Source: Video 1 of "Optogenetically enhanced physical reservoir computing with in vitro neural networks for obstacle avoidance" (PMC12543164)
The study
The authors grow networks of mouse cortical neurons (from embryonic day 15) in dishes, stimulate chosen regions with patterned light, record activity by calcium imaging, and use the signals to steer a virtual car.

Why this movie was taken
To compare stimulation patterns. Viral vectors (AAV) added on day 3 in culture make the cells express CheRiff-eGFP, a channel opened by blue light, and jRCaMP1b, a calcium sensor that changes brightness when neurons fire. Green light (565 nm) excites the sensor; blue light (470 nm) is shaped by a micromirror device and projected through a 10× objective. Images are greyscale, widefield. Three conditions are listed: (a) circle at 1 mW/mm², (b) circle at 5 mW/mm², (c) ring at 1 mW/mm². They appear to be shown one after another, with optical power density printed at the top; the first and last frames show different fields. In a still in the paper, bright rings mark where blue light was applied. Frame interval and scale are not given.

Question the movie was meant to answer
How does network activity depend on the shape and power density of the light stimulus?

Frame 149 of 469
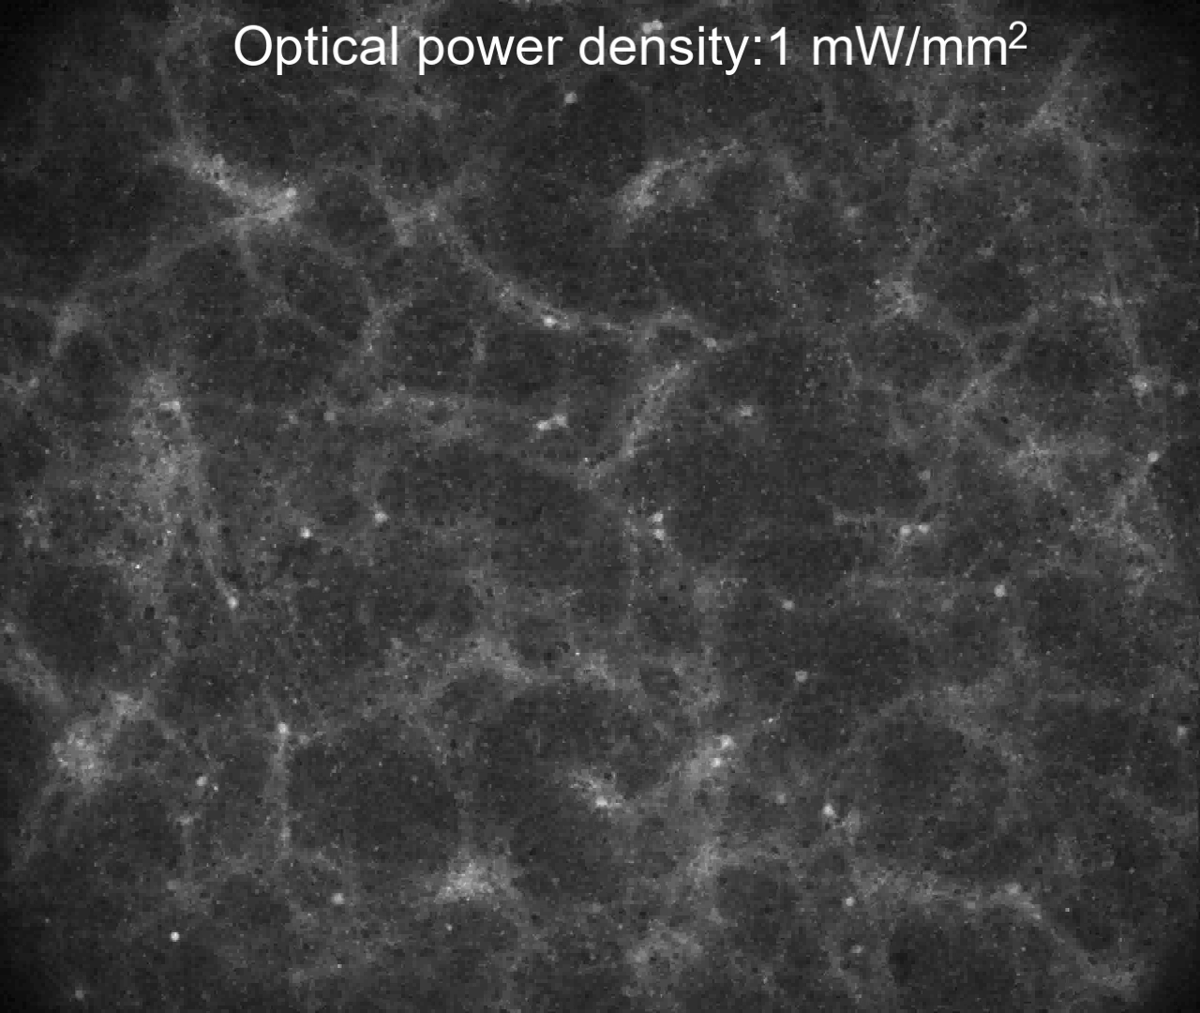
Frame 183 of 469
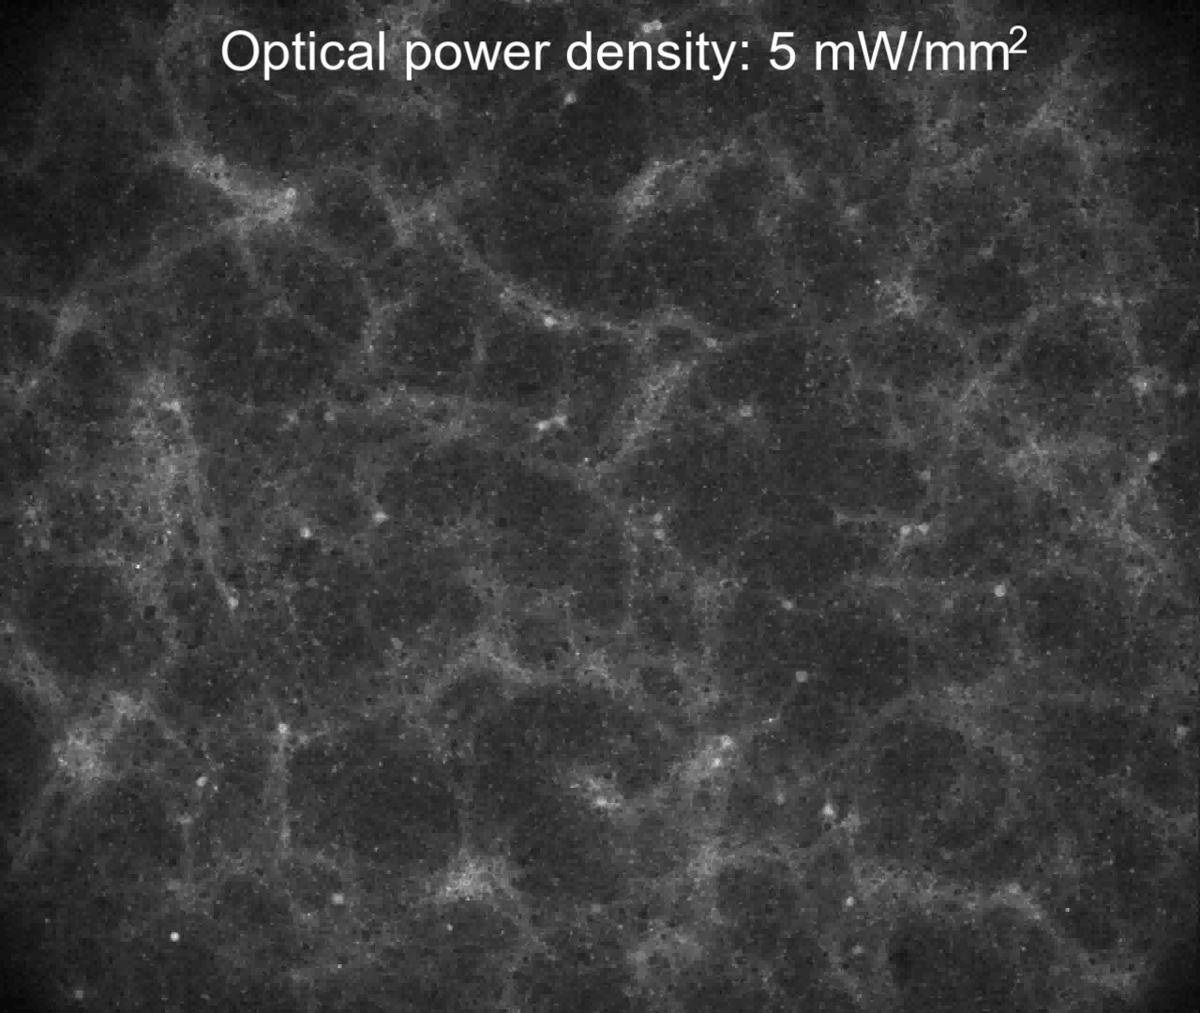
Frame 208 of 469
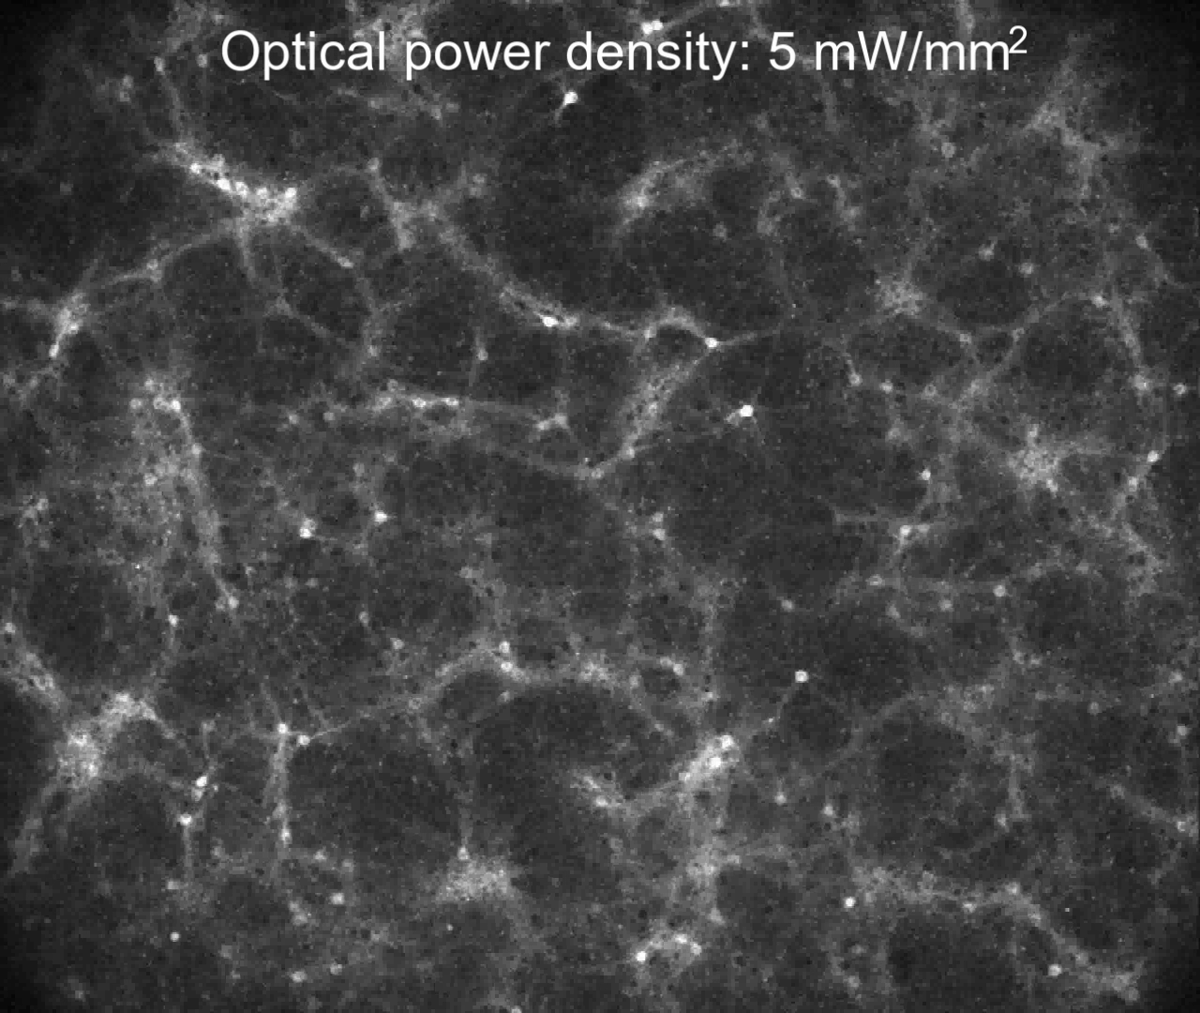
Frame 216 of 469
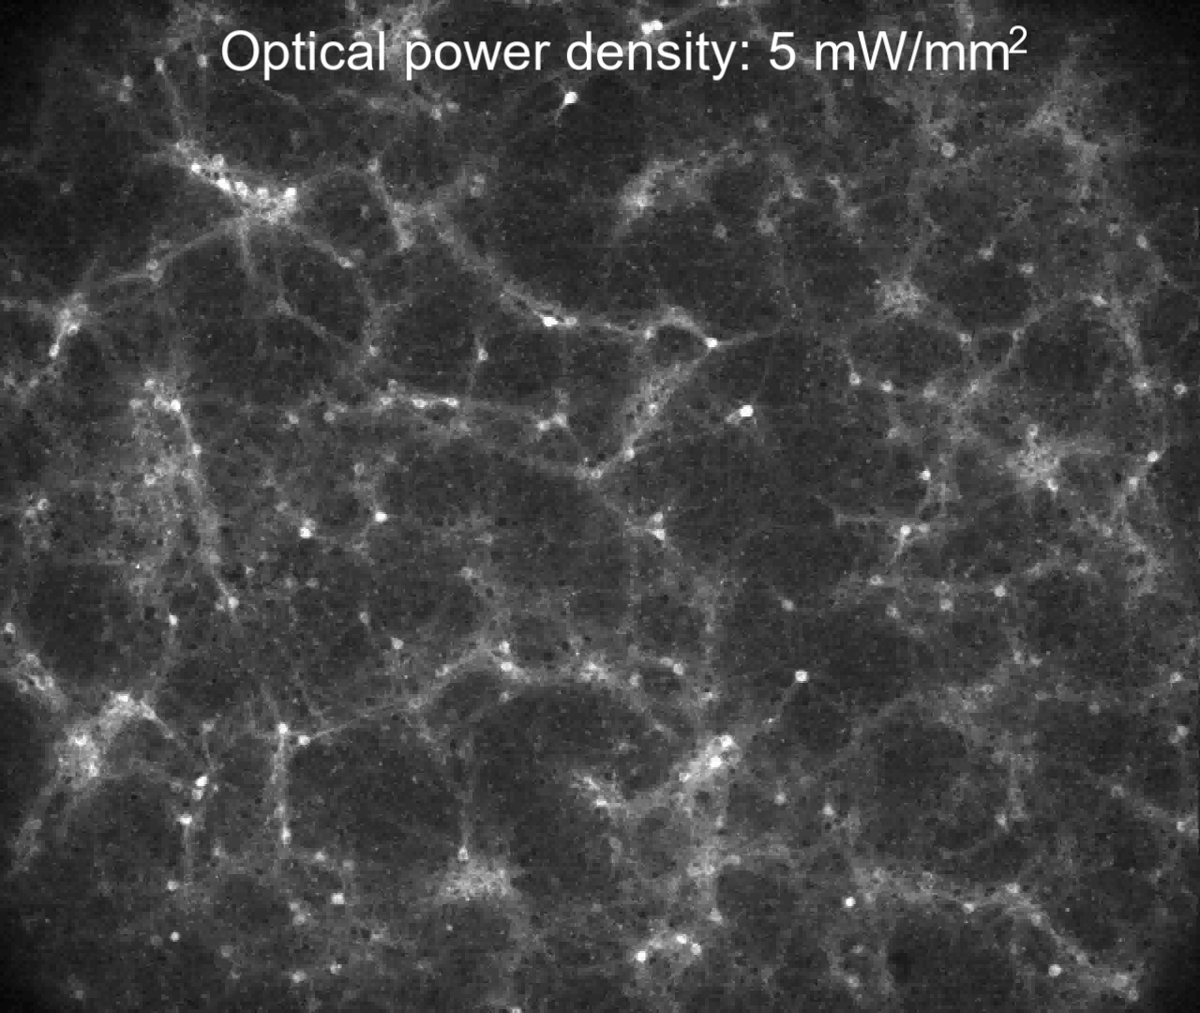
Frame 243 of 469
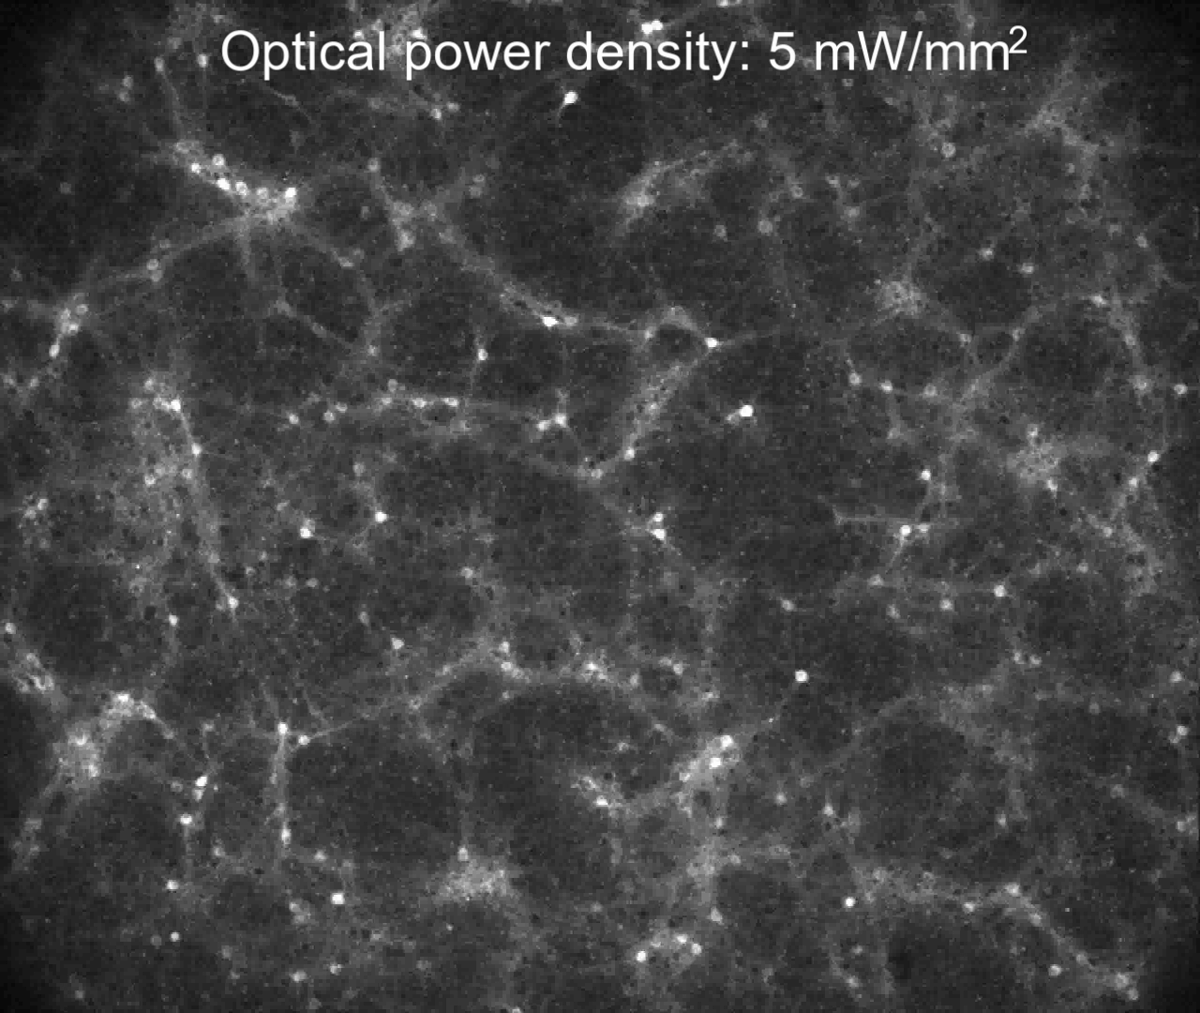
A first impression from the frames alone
The most strongly lit cells are among the last to fill with calcium in the network response they apparently triggered. At frame 200 the soma just outside the disc, the arc of bundle above it and distant clusters are already bright, while the lit soma pair is still close to its frame 183 level. The pair is only modestly brighter at 208. It becomes bright after the second pulse (216, 226) and brighter again by 243-251. If CheRiff drove these cells first and hardest, they should lead or match the others. Possible explanations are depolarisation block during strong light (sodium channels inactivated), brief bleaching or a dark state of the sensor in the lit patch, or weak synaptic coupling that lets the pair follow light but not the burst. The ring gives a similar hint, because its brightly glowing lower arc is faint by 409 while the unlit fork is strong. The notes record the steps in the pair but not its lag behind distant cells.

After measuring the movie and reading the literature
Two slow lit neurons follow the light pulses
Two neurons inside the blue spot brighten slowly during one network-wide burst, but three lit neighbours are not late and the two slow cells brighten after the light pulses, so this movie gives no sign that light delays or silences the cells it hits.

The reader saw two neurons inside the blue disc stay dim while much of the network brightened, and suggested that the most strongly lit cells fill with calcium last, perhaps because strong light blocks them.

What could not be tested comes first. There is one 5 mW burst in one culture, the disc is saturated during each flash, and there is no patch recording or sensor-only control. The cause is therefore untested.

The slow pair is real. Before the second 5 mW pulse its cells had made 27% and 40% of their eventual rise, against a median of 73% among 291 responding spots. But this is 2 of 5 responding lit cells. The other three were ordinary (66-77%), about one spot in five anywhere was as late by half-rise, and distance from the light did not predict timing. As a group the lit cells did not differ from far cells (p=0.12 raw; 0.28 background-subtracted), although five cells cannot exclude a moderate delay. The outside soma used for comparison was unusually early and clipped. On the ring, lit cells rose with the rest.

The pair's onset is not late, and these cells follow the light. At 1 mW, 9 of 10 pair cell-pulses gave a step above the 95th percentile of far cells (7 of 10 after background subtraction); for all five lit cells the counts are 19 and 13 of 25. At 5 mW the pair did not stand out after the first pulse, but jumped after the second and third (+30/+40, +19/+13). None of 30 equally slow far spots matched the second jump. Block or bleaching gives no reason for such upward steps, but a brief block within the flash would be invisible. Sensor photoactivation is not excluded without a control; other lit structures mostly did not step, and jRCaMP1b is reported not to photoswitch.

The pair looks late mainly because its brightness is completed by later pulses. I first thought both cells were weakly recruited by the burst. That fits only the upper one; the lower gained an ordinary amount between pulses, and the lit cell with the strongest 1 mW steps gained more than 93% of far cells. Chance variation between cells is enough.

The paper reports that lit neurons respond to light, in text and Fig. 2d; I found no mention of the lag. The nearest study used the same actuator and sensor and compared lit and unlit zones. What is left is an ordinary detail.

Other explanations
1. Depolarisation block during strong light. For: the first 5 mW step (+15/+14) is no larger than a first 1 mW step (about +17/+10). Against: later 5 mW pulses give some of the largest upward steps in the field; other lit cells are not delayed; the slow phase continues in the dark. Principal cells were relatively resistant in PMC3904216, but that paper cites work finding the opposite ranking. A brief block inside the flash is invisible. About 8%.
2. Bleaching or dark state. Against: steps are upward and disc background does not fall relative to its surround. About 3%.
3. The upward steps are photoactivation or residual glow, so light-following is only apparent. For: six non-responding lit structures rise slightly in 23 of 30 raw cases. Against: only 5 of 30 exceed the far 95th percentile, and jRCaMP1b is reported not to photoswitch (PMC4846379). Needs a sensor-only control. About 9%.
4. Weak synaptic recruitment of the pair. Fits 1 of 2 cells. About 10% as the explanation for both.
5. Burst led from distant hubs, or a spontaneous burst coinciding with the pulse. Distant clusters are bright at 192 (a check map); literature supports leader sites. Compatible with the best explanation; untestable from one burst.

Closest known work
Nearest: PMC6041400 (opened, passages): CheRiff plus jRCaMP1b cultures, patterned light, stimulated versus non-stimulated zones. Same: lit cells follow light; their response did not change significantly with synaptic blockers. Differs: peak amplitude by zone, no order of recruitment in the passages read. Left as new: only the slow fractional rise of two cells in one burst, which is within the range of unlit cells.
PMC5567348 (opened, passages): evoked bursts have an early direct and a late network phase, and spread in endogenous order largely regardless of stimulated site. Electrical, electrodes.
PMC11555060 (opened, passages): optogenetic direct and indirect responses; bursts prolong latency in some neurons. Millisecond scale.
PMC3904216 (opened, passages): light-induced depolarisation block, mainly in interneurons.
PMC4846379 (opened, passages): jRCaMP1a/b do not photoswitch.
PMC3704672 (abstract only): leader neurons in evoked bursts.

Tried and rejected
Group lag of lit cells by fraction of rise (not significant). Distance gradient (none). Normalising to the pre-second-pulse window, where the upper pair cell is early (97th percentile) and the lower ordinary (68th). Weak burst recruitment for both pair cells (fits 1 of 2; withdrawn from the first draft). "Steps with each pulse in all lit cells" (13 of 25 above the far 95th percentile after background subtraction; narrowed). Ring on/off comparison (no difference). Excluding clipped cells (same conclusion). First script ran out of memory and was rerun.

